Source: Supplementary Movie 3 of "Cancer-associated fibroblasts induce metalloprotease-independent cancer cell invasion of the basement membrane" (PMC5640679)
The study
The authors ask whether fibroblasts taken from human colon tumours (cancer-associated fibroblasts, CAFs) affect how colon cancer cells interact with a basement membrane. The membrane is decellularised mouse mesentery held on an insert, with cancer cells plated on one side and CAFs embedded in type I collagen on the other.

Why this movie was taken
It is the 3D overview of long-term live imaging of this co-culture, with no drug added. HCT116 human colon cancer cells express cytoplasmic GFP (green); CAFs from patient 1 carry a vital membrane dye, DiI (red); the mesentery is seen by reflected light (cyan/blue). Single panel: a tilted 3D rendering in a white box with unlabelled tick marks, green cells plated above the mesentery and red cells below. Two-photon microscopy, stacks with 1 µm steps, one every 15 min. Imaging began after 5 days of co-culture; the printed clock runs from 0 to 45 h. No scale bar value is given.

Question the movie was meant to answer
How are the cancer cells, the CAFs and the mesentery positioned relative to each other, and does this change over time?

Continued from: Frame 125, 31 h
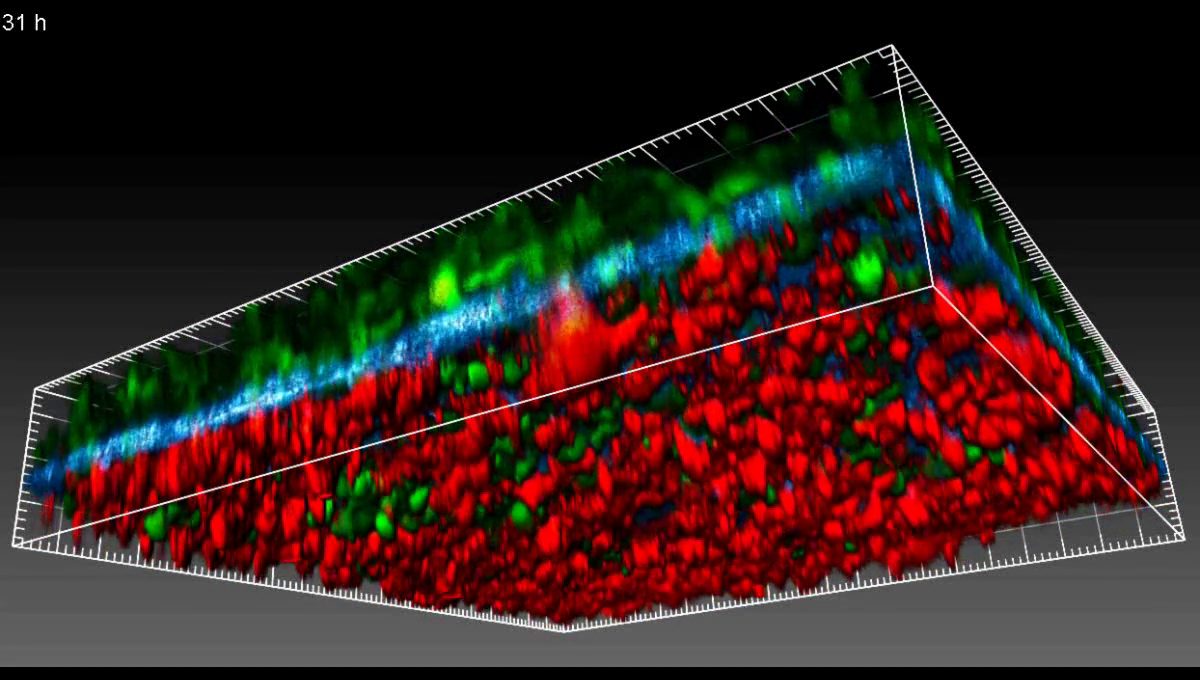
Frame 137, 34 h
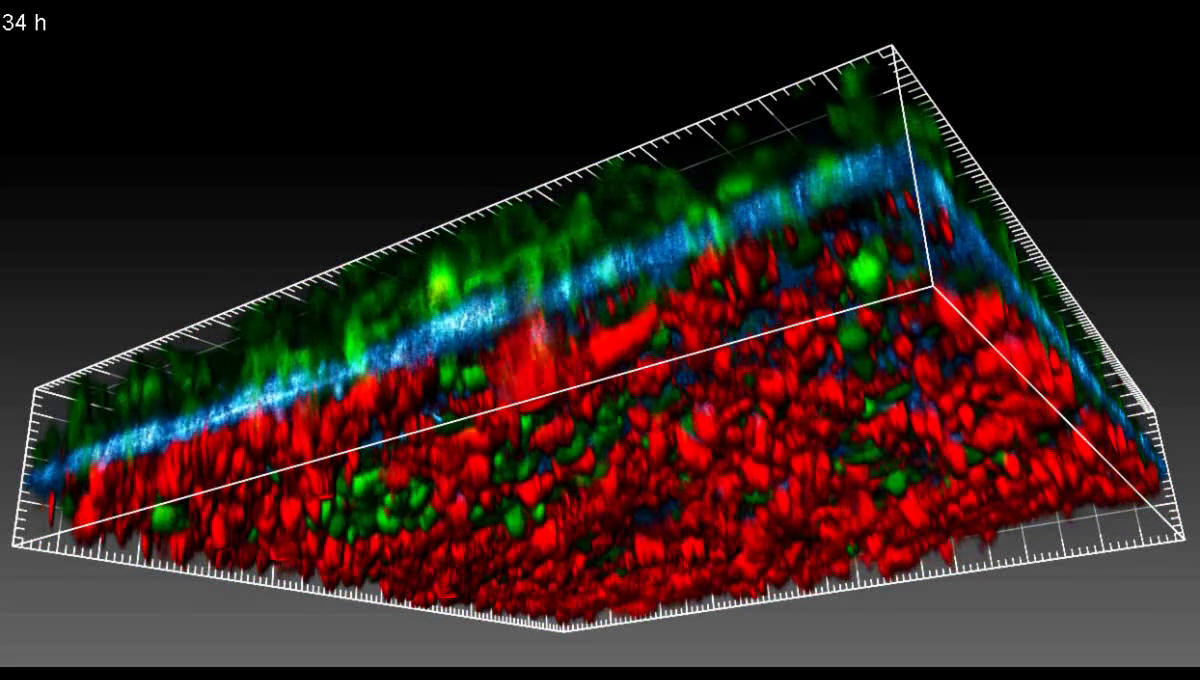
A CAF slides along the underside of the mesentery, and the weakened stretch of the sheet travels with it. The wedge-shaped CAF separates from its oblique neighbour by about 32 h and its tip withdraws from the band as the GFP-DiI overlap shrinks. Over the same hours the dimmed stretch of reflection moves along the sheet in step with the tip, deepening to about half its earlier brightness by 34 h, while the stretch left behind recovers. A thin reflective streak sits at the CAF's upper end, below the sheet. Dimming that follows the cell and fills in behind it fits matrix pulled down by a moving contractile cell rather than a permanent hole, though an optical shadow would also follow the cell.

Directly above, HCT116 GFP extends as a vertical strand into the dimmed stretch from about 33 h. This would fit pulling that loosens the sheet and lets cancer cells in, but GFP shining through or axial blur could look similar, and no cell passes through.

At the known gap, a narrow GFP strand crosses the band again by 34 h, suggesting repeated protrusion. Among the CAFs, GFP clusters enlarge, including below the bright corner body, and GFP on the stromal face reaches about 6.2% of that view.

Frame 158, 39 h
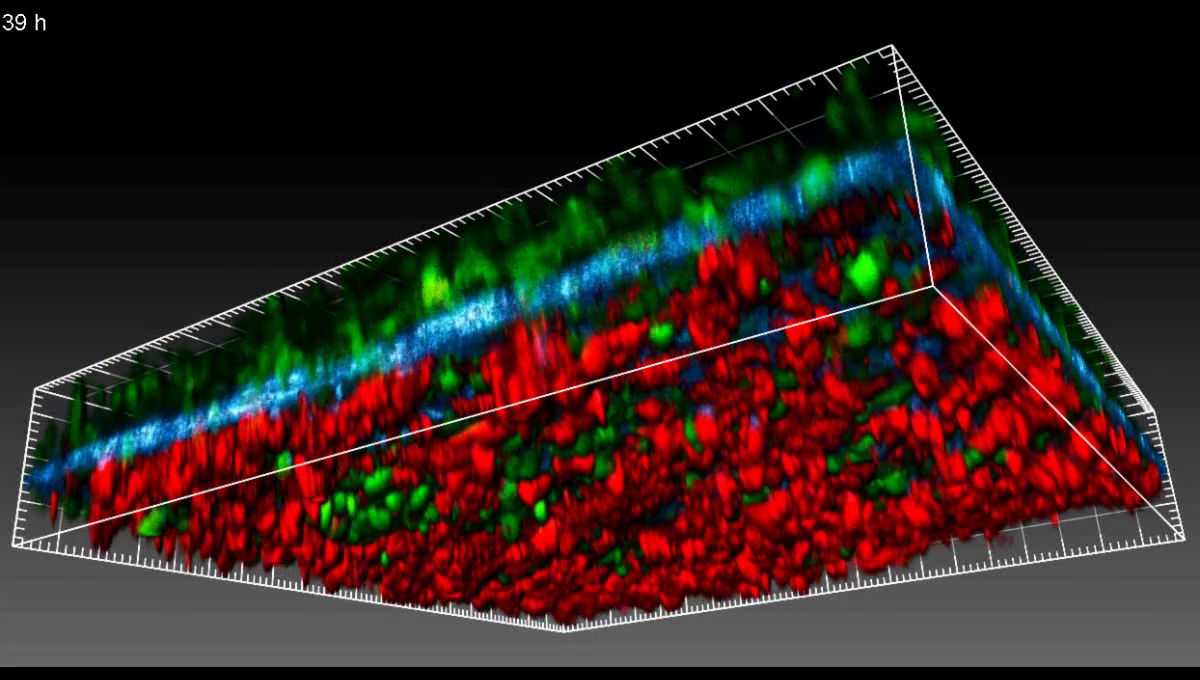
The mesentery recovers where a CAF has let go. The wedge-shaped CAF loses its compact shape and splits into upright strands, with reflective material among them from about 37 h, perhaps bundled collagen. Directly above, the GFP strand fades and most of the reflection returns. Recovery as the CAF loses its hold is what reversible pulling would produce, and it closes the stretch without a cell having crossed. Beside the known gap, by contrast, the reflection dims by about a quarter to a third between 34 and 39 h with no single CAF clearly attached, so pulling is not the only possible cause of thinning.

An HCT116 body consolidates in the stroma at the far end of the oblique CAF: a weak GFP patch at 34 h becomes compact by about 36 h, then enlarges and rounds up as that CAF shortens and breaks into smaller pieces. A second emerges along a deeper CAF's flank from about 36-37 h. GFP on the stromal face rises more slowly, to about 7.3% of that view. These fit cancer cells taking space that CAFs yield, though uncovering remains possible.

At the gap, the CAF below broadens upward, briefly overlapping GFP near 37 h, and the GFP strand then shortens: more probing, no proven passage.

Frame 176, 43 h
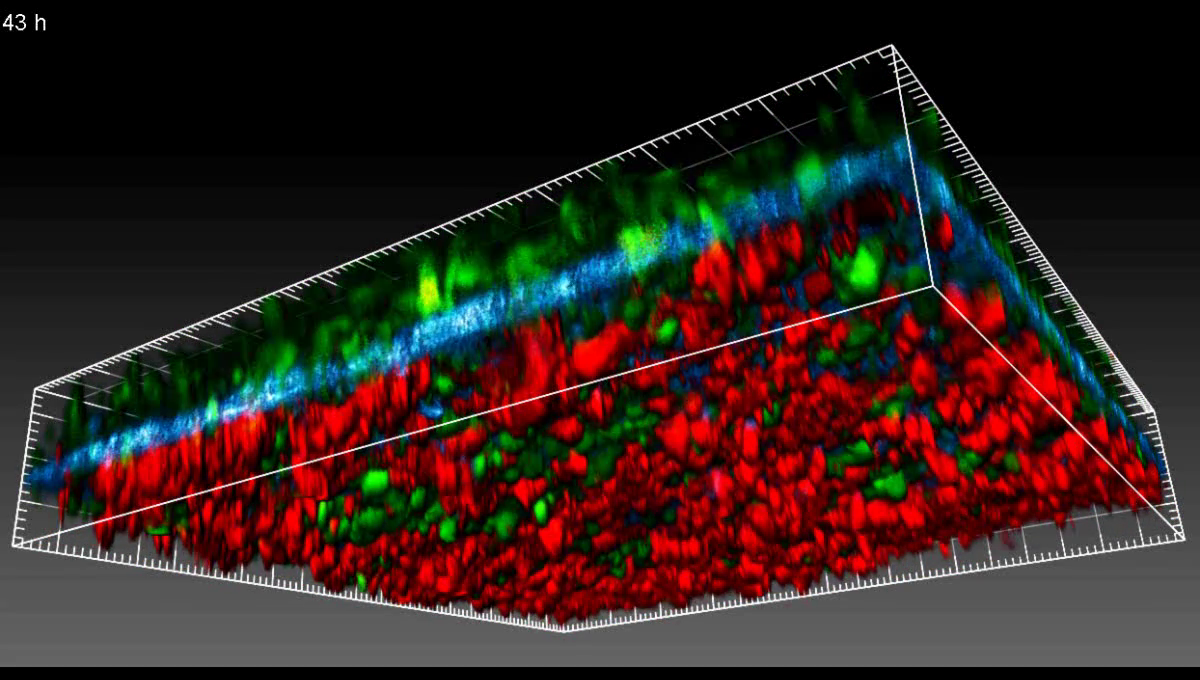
At the known gap, HCT116 cells and the CAF below are in contact again: from about 40 h a GFP strand lengthens through the reflective band to meet the CAF's narrowed tip, and it persists to 43 h. This is the longest recent contact there, but no cell body passes through. Next to the gap, a GFP body brightens from about 40 h where the reflection had already dimmed, and stays cell-sized, flecked with DiI. The upper face of the band is indented where it sits, leaving only a thin reflective layer beneath, which fits a cancer cell settling into a thinned part of the sheet; axial blur or light lost in the cell could look similar.

Beneath the sheet, the stranded CAF thins further and dark space opens within it. The GFP body beside the oblique CAF fades by about 41 h and reappears by 43 h, so my "consolidating" was premature; it is probably shifting in and out of view.

Deeper, GFP patches spread between CAFs from about 41 h, while one near the far end is lost. Gains now nearly balance losses, and GFP on the stromal face levels off just under 8% of that view, suggesting local rearrangement rather than a continued advance.

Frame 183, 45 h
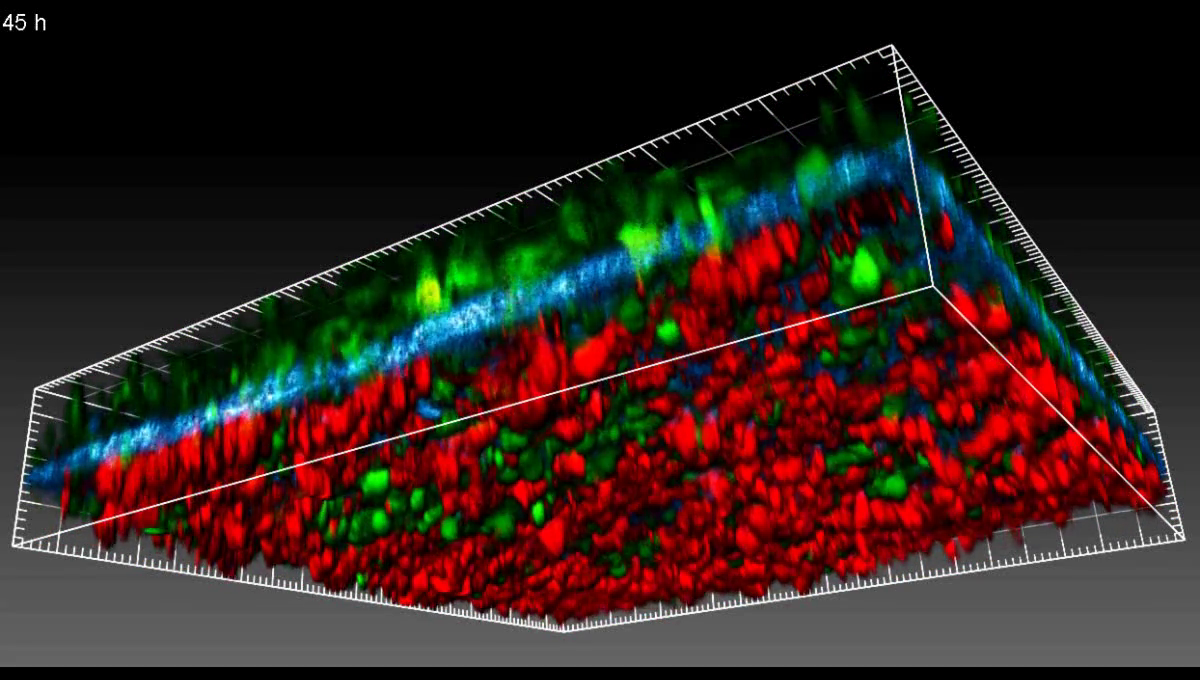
At the known gap, HCT116 cells keep their foothold while the CAF beneath changes shape. The GFP strand through the reflective band brightens steadily from about 44 h. The CAF's narrowed tip meanwhile blunts and spreads sideways along the underside of the mesentery, leaving only a small GFP-DiI overlap. If the CAF had been pulling on a linked protrusion, the strand might have retracted as the tip blunted. Instead it persists, so it probably holds itself in the opening, though still no cell body passes.

Beside the gap, a thin DiI spike becomes clearer beneath the cell-sized GFP body, which still sits in its dent in the reflection; this fits a CAF process reaching toward it, or axial blur. Deeper, a GFP sliver grows between two CAFs, by movement or uncovering, while established GFP bodies stay put.

After 45 h, most cancer cells remain above a largely continuous mesentery and CAFs below, but the stromal face is no longer nearly free of cancer cells: GFP fills about 8% of it, against under 1% at 0 h, and CAF coverage has fallen. The movie shows invasion accumulating without barrier collapse and without a resolved crossing; how CAFs might enable it needs perturbation to settle.

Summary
The co-culture rebuilds a tumour boundary: HCT116 cells on one side of a decellularised basement membrane, contractile, matrix-remodelling CAFs on the other. In other systems, cancer cells cross through proteolysis, force or existing gaps; cancer spheroids, for example, send contractile protrusions through perforations and pull on collagen (PMC10605924). Here the mesentery stays a largely continuous reflective sheet for 45 h, while cancer cells accumulate on its stromal side.

GFP on the stromal face rises throughout, from about 0.7% of that view at 0 h to 2.6% at 23 h, 6.2% at 34 h and 8% at 45 h, and from about nine patches to nearly fifty. It climbs fastest between about 23 and 34 h, then levels off.

At a narrow break present from the start, HCT116 GFP forms a column by 9 h, and cell-like bodies appear below it by 13-14 h. GFP strands then come and go there, without a resolved crossing. CAFs reach up to the sheet at about 18-25 h and again from about 29 h. Each time the reflection above the tip dims by a third to a half, reflective material appears in the tip, and the sheet largely recovers when the CAF leaves or moves on.

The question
HCT116 cells lie above the mesentery and CAFs directly beneath it, close enough to touch it. This layering is clear at 0 h and still recognisable at 45 h, so the movie answers the positional part clearly. It changes over time: cancer cells mix increasingly into the CAF layer, while the sheet shows no general collapse.

CAF coverage of the stromal face falls from about 73% at 4 h to 56%, by movement, loss or fading dye, so some GFP is uncovered rather than new. But a companion side-on section, apparently of the same culture, shows GFP below the sheet rising about sixfold with little change in CAF signal, so accumulation is real. The movie answers only partly how cells get there: no cell is followed across, and division below the sheet could add to entry. Without a CAF-free control, it cannot show that CAFs cause invasion.

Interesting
First, stromal GFP appears as clusters as well as single bodies, especially from 23 h. Cancer cells might enter as groups, or divide after single cells enter. I am fairly confident of the clustering, not its origin. Nuclear labels with lineage tracking, with and without a division blocker, would separate these.

Second, the sheet dims locally above an attached CAF, the dimmed stretch travels with the cell, and it fills in afterwards. This looks like cyclic pulling that stretches the sheet reversibly. Confidence is high for the reflection change, moderate for pulling, because a cell might also distort the light. Fiducial beads on the mesentery, with and without myosin inhibition, would test it; a protease inhibitor would test digestion separately, and a laminin label would show whether the basement membrane itself opens.

Third, a GFP-DiI spot above the mesentery fades in DiI over the first hours, while a second, cell-sized GFP body beside it grows and ends strongly double-labelled. It might reflect uptake of CAF membrane or dye transfer, but axial blur is possible, so confidence is low. CAFs with a genetically encoded membrane label, imaged at higher axial resolution, would help.

